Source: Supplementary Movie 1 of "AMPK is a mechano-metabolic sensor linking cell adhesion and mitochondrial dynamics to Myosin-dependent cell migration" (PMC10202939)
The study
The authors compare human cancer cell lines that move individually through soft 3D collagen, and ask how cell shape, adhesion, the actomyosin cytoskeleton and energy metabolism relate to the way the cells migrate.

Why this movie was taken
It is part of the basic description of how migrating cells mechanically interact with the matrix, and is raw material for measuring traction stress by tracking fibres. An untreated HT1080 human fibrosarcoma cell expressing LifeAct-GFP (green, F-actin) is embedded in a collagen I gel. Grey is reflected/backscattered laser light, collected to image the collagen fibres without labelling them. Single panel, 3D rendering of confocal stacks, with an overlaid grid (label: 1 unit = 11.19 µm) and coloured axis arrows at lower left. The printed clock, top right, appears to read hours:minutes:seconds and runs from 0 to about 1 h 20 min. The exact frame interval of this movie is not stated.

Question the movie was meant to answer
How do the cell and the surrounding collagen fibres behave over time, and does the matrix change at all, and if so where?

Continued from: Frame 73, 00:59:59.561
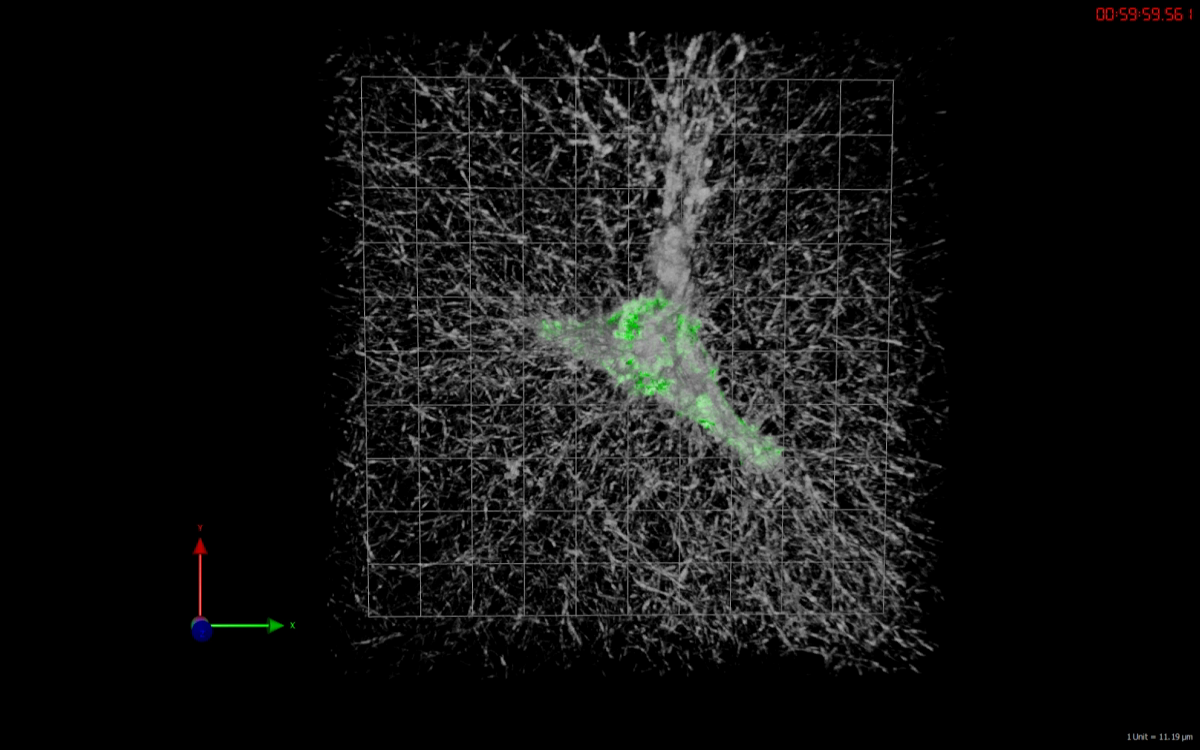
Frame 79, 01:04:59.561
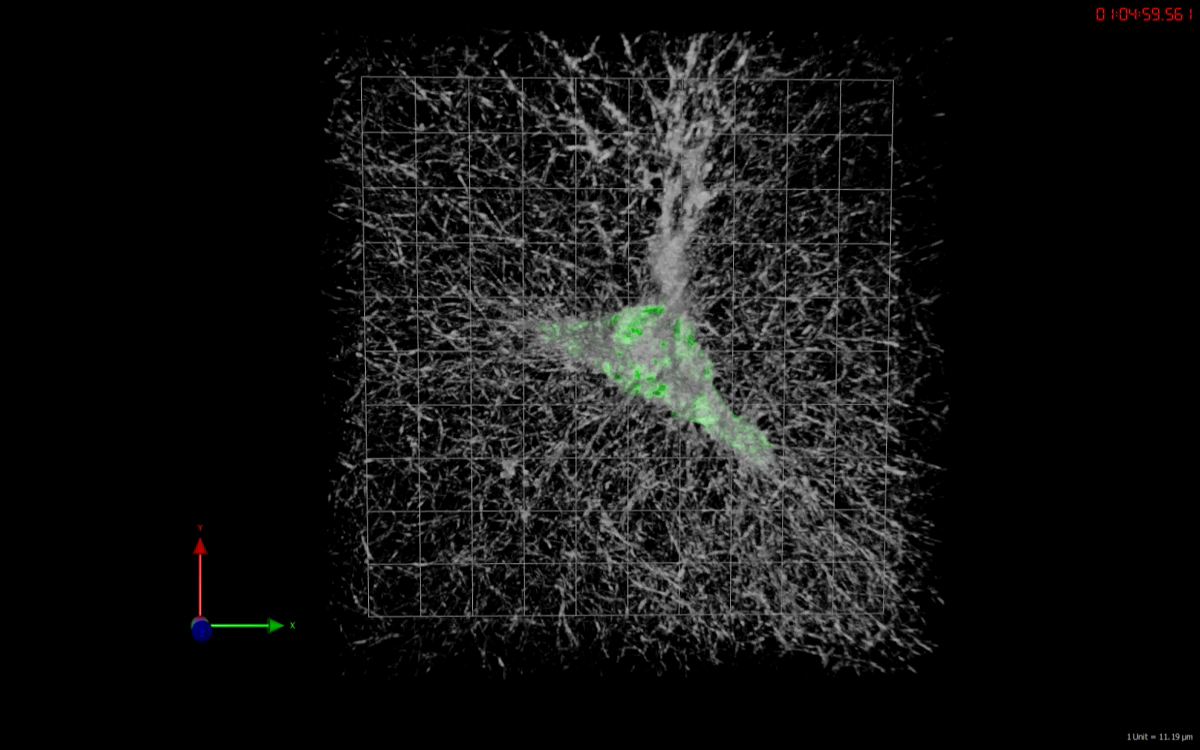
The cell shortens along two of its three extensions at once and draws in collagen at both. The third corner withdraws another 2 µm or so, and its broken rim becomes a smoother F-actin-rich edge. The collagen band comes with it by about 1 µm along its whole length, from the near end past the bright clump to its outer fringe. A band that moves as one piece, instead of stretching most near the cell, behaves like a taut cable already loaded to its far end, and it favours actomyosin load over simple exposure of older fibres.

One long arm retracts 2 to 3 µm, losing its brightest tip F-actin and flank spikes, so the actin renewal I suggested there was brief. Fibres beyond its tip move about 0.7 µm toward the cell relative to the rest of the gel, so this arm hauled matrix as it withdrew. The other arm keeps its reach, but its F-actin disperses into small patches, perhaps while older adhesions hold. The flank between the corner and the shortened arm bulges slightly, probably as cytoplasm returns to the body. The whole field also shifts by about 0.7 µm, near and far alike, which is probably the stage and is not traction.

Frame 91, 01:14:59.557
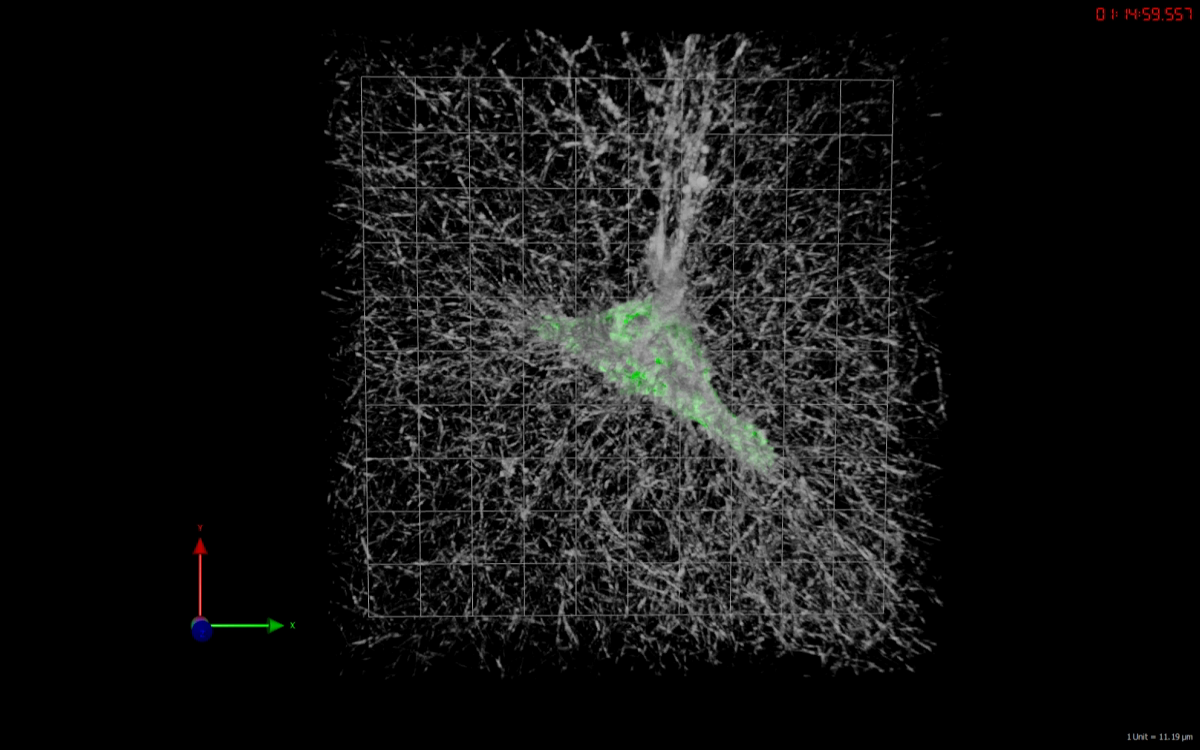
The collagen band gives way between its far and near parts, and its outer length springs away from the cell. For the first five minutes it is steady. In the next five the bright clump and all the strands around and beyond it move 2 to 3 µm outward together, while the near end stays with the cell. Most of the surrounding gel moves by no more than about 0.3 µm, so this is a local release of stored tension and not a shift of the field or of depth alone. The band probably slipped or tore within its inner half; the failure itself falls between frames.

The inner band shows the same event. A gap opens to within about 10 µm of the cell, leaving thin, straight, parallel strands between a dense base on the cell and the receding outer part, as if the remaining fibres now bridge the failing stretch. At the third corner the F-actin edge parts around that dense, LifeAct-poor base, which reaches the body. In deformable fibre matrices, stretch followed by adhesion failure is known to release such sudden recoil (PMC6414652), so a cell adhesion letting go could equally have started it.

Both long arms edge outward by only about 1 to 2 µm, one within the first five minutes and the other over the whole interval, so they keep their hold while the band yields. The flank bulge flattens, as if cytoplasm were moving back into the slimmer arm.

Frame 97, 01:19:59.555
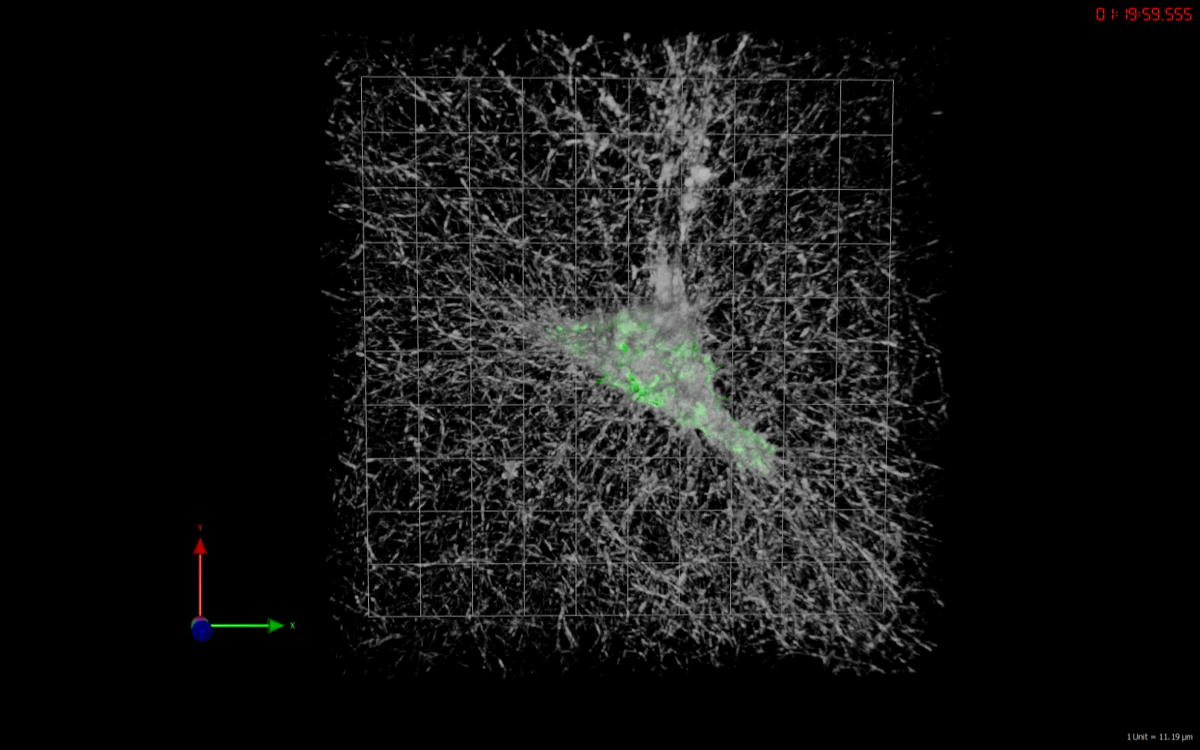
The cell and the outer collagen band spring apart. The outer band moves a further 1.3 to 1.7 µm away from the cell, while the body shifts about 2 µm the other way and fibres on its far side are pushed or carried along by about 0.7 µm. Equal timing and opposite direction are what the loss of a shared, tensed link should give: each side relaxes toward its own anchors. The step resembles, on a small scale, the recoil-driven translocation described when a trailing adhesion fails (PMC6414652).

The link itself has largely parted. The band's near end stays on the cell as a short, blunt stub. Just beyond it, over some 8 µm, the dense collagen is reduced to a few ragged strands. Failure therefore lies within the band or along a thin cell process inside it, and not at the visible cell edge. Slip between fibres, breakage and earlier proteolytic weakening would look alike here.

The F-actin-rich shoulders beside the band withdraw by 2 to 3 µm, while the opposite flank advances with stronger F-actin and a short spike, so new actin assembly probably adds to the passive shift. One long arm holds its reach, perhaps as an anchor; the other slips back about 2 µm. The last two intervals make the band the clearest site of matrix change, and show that much of its outer deformation was elastic.

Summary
The HT1080 cell grips collagen, pulls with actomyosin and rebuilds F-actin-rich ends, a cycle known from other mesenchymal cells. Here the cell mainly drew itself in: its tip-to-tip span fell from about 80 to 56 µm in 80 minutes. One long arm gave up roughly 18 µm, about 7 µm of it in the first five minutes, with brief recoveries. The other extended slightly by 25 min, snapped back about 6 µm by 35 min (some 2 µm of this shared by the whole body), partly rebuilt by 40 min and ended a few micrometres short of its start.

The third corner withdrew about 9 µm in steps, interrupted by an F-actin knob (20 min) and a rim (50 min), so it behaved as a rear only on balance. It hauled in a collagen band that predated filming. Between 70 and 80 min that band gave way: its outer part sprang away from the cell and the body shifted the other way, leaving a short stub on the cell. The opposite flank advanced only 2 to 3 µm, so the cell reshaped itself more than it migrated.

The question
The matrix does change, chiefly at the collagen band on the net rear. While attached, the band is drawn inward, at first most near the cell (5 to 10 min) and later along its whole length by about 1 µm (60 to 65 min). From 70 to 80 min its outer part moves back outward by about 4 µm in two steps while the near end stays with the cell. The surrounding gel does not share this motion, so the outer band was under elastic tension that was released. Fibres beyond the long arms are also pulled inward by 0.5 to 1 µm (5 to 15, 20 to 25 and 60 to 65 min), and weaker aligned streaks remain there. Fibres close to the cell often move with it by about 0.5 to 1 µm, less so farther away.

The outer band's recoil roughly undoes the inward displacement gathered during filming, so much of that part is elastic; the stub and the aligned streaks persist, so some change may be lasting. Whether the link failed by slip, breakage, adhesion loss or proteolysis is not shown. The band's formation was not filmed, five-minute sampling misses the failure itself, uniform shifts of up to 0.7 µm are probably the stage, and this is one cell.

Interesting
1. The corner keeps pulling the band after the F-actin knob disappears by 25 min. Load may pass through adhesions poor in visible F-actin, or through fibres tangled around the membrane. Fairly sure of the attachment until 70 min, unsure of the mechanism. Test: image β1 integrin and paxillin, then cut the band by laser and measure recoil.

2. Failure, recoil of the outer band and the opposite shift of the body come together at 70 to 80 min. This resembles the stretch and recoil that move cells in soft fibre matrices (PMC6414652), though the step here is only about 2 µm. Confident of the recoil, unsure whether the band or an adhesion failed. Test: film at seconds, with adhesion and membrane labels, and repeat with blebbistatin and with an MMP inhibitor.

3. A LifeAct-positive speck lay in the band at the start and lost about two thirds of its signal by 20 min, far faster than the cell dimmed. It may be a fragment torn off in an earlier release; LifeAct-positive puncta left in the matrix behind the cell have been reported after such recoil in collagen gels (PMC6414652). Low confidence; a depth change could also dim it. Test: add a membrane dye and a direct collagen label.

